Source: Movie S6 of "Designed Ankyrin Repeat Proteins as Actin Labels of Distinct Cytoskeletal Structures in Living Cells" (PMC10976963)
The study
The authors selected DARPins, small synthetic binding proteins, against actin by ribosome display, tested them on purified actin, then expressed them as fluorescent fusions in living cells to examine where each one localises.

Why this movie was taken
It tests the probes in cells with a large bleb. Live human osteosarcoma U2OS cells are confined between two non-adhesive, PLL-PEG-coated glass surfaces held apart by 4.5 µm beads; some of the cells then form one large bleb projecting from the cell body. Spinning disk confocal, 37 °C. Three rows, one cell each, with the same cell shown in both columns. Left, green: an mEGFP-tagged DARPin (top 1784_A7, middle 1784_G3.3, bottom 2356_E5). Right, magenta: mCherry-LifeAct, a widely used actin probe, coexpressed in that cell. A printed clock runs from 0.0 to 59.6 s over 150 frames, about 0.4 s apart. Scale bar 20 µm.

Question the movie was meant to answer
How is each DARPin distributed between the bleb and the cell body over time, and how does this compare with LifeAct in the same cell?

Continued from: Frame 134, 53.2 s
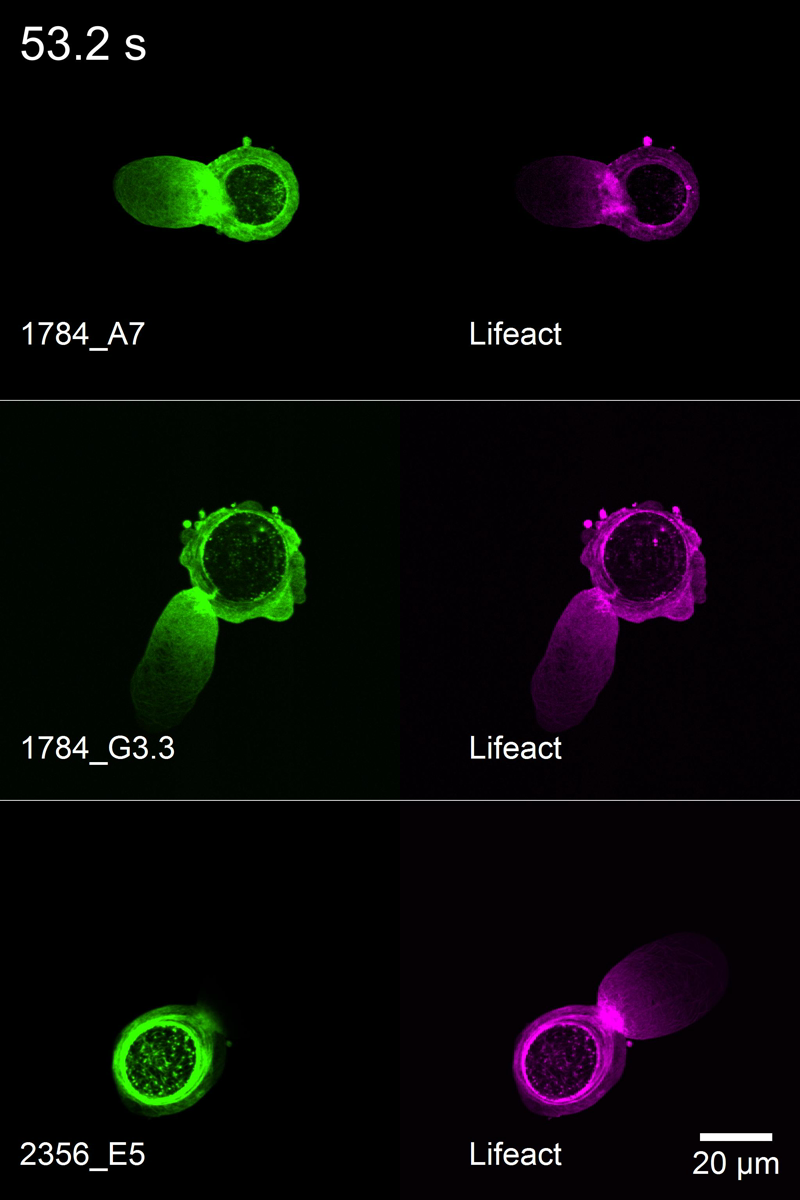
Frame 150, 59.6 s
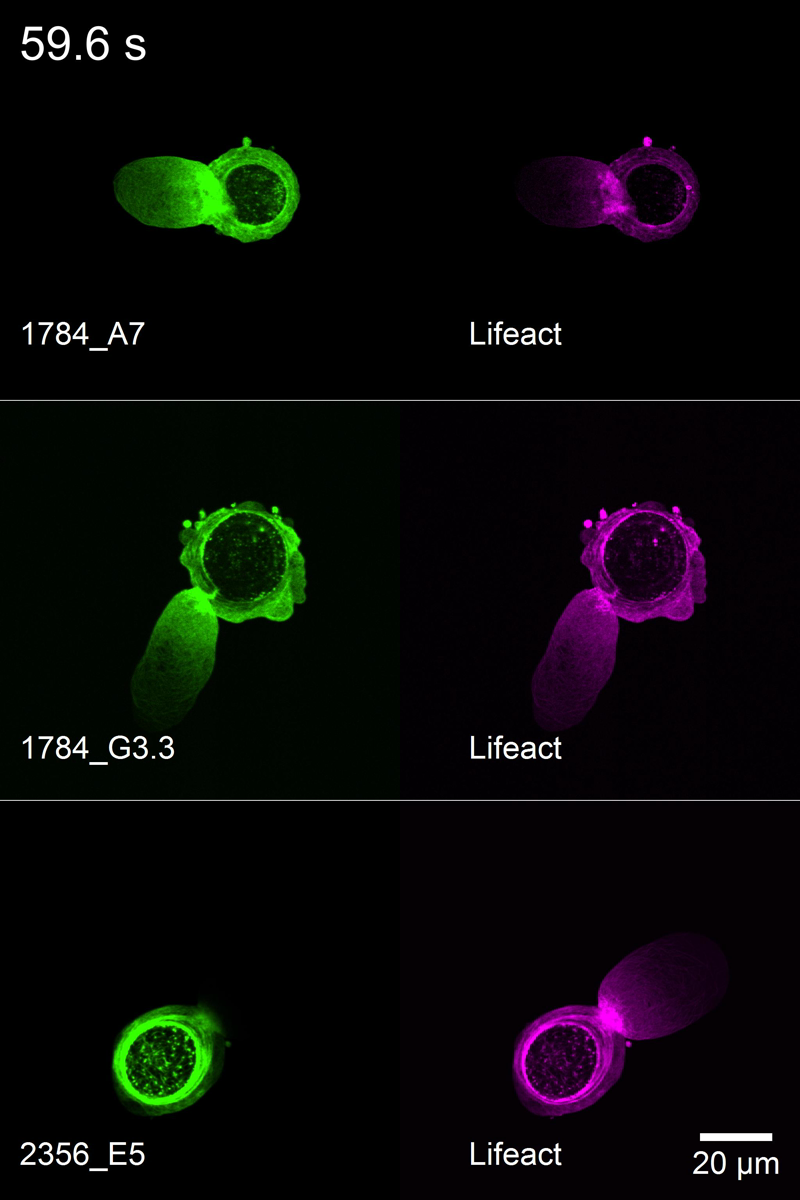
The confined cells end the minute with large blebs of nearly unchanged size and cortex still flowing toward each neck. Around them, the bodies keep blebbing. The chain on the 1784_G3.3 cell now spans about 8 µm more margin than at the start, and its oldest lobe has roughly tripled in 1784_G3.3, doubled in LifeAct and drawn in by almost 1 µm from its peak. On the 2356_E5 cell the detachment front has reached the side opposite the neck, about 20 µm from where it began.

Over 59.6 s each DARPin keeps its own distribution in the large bleb: 1784_A7 extends to the tip, 1784_G3.3 declines more steeply than LifeAct, and 2356_E5 stays in the body, weak even at the neck. Yet 2356_E5 does load onto rebuilding cortex in the body, later than LifeAct. This fits a slowly exchanging probe that flow keeps out of the bleb, although filament conformation or competition with actin-binding proteins could also act. With one cell per probe, affinity, expression and flow speed also differ. Photobleaching recovery would test exchange, and slowing the flow would test transport.

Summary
Without adhesion, confined cells probably use cortical actomyosin contraction to push cytoplasm into a large bleb. The blebs already exist at 0.0 s and keep nearly the same size to 59.6 s, but they are not static. Cortical texture flows from tip to neck throughout, at roughly 13 µm/min in the 2356_E5 cell, 6 µm/min in the 1784_A7 cell and 3–4 µm/min in the 1784_G3.3 cell, as in confined melanoma cells (PMC4522647). The lasting LifeAct gradient is therefore a flowing steady state; assembly toward the tip and disassembly near the neck are inferred.

The bodies keep blebbing. On the 1784_G3.3 cell a side bleb becomes a chain: new faint lobes lift off at about 11, 23 and 38 s along the margin, while older lobes gain both probes. Other faint blebs rise nearby, the last at about 50 s. On the 2356_E5 cell an actin-poor crescent travels about 20 µm round the margin, its trailing part recovering cortex and drawing in, and a new bleb opens beside the neck at about 29 s. At the tip of the 1784_A7 bleb, small caps of membrane lift ahead of thin actin arcs.

LifeAct dims in all three cells, to roughly 45% of its starting signal in the 1784_A7 cell and 70–80% in the others, while the DARPins lose only about 10%. mCherry bleaching is the probable cause.

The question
1784_A7 labels bleb and body and extends to the tip somewhat more evenly than LifeAct, although it too is densest at the neck. 1784_G3.3 labels both but declines more steeply than LifeAct and is very weak at the tip. Both move with the LifeAct texture. 2356_E5 stays on the body's bundles and puncta, falls away within a few micrometres at the neck, and is nearly absent from a bleb that LifeAct reveals. All three patterns persist for the minute.

A likely reason is exchange combined with flow. Elsewhere in this study, probes with faster turnover label dynamic structures such as lamellipodia, and slowly exchanging ones stay mainly on stress fibres. A slowly exchanging 2356_E5 would be swept rearward faster than its small free pool could spread forward. This movie shows the flow and the exclusion but does not measure exchange. There is one cell per probe, flow is fastest in the 2356_E5 cell, the brightest necks are saturated, and bleaching makes late LifeAct ratios unreliable.

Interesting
1. 2356_E5 does enter newly built cortex in the body, but late. In the bleb beside the neck, LifeAct roughly doubles within 30 s of detachment while 2356_E5 is still far below its earlier level; in the older crescent it recovers over 40–60 s. At similar LifeAct signal it is much weaker in the large bleb. A nearby bound reservoir and little flow could explain the difference, but filament type could too. Photobleaching recovery in each place, with myosin inhibition to slow the flow, would test this.

2. Side blebs spread along the margin, each new lobe starting beside the last. Pressure may peel membrane from cortex at the edge of the detached patch while cortex rebuilds behind. The order is clear, the cause a guess. Co-imaging membrane, ezrin and myosin would test it.

3. 2356_E5 strongly labels compact puncta over the probable nuclear region, which do not move. Stationary, long-lived actin may suit a slow binder, and actin-binding domains can also sense filament conformation (PMC7688639). Tracking single probe molecules on puncta and in the flowing cortex would separate the two.

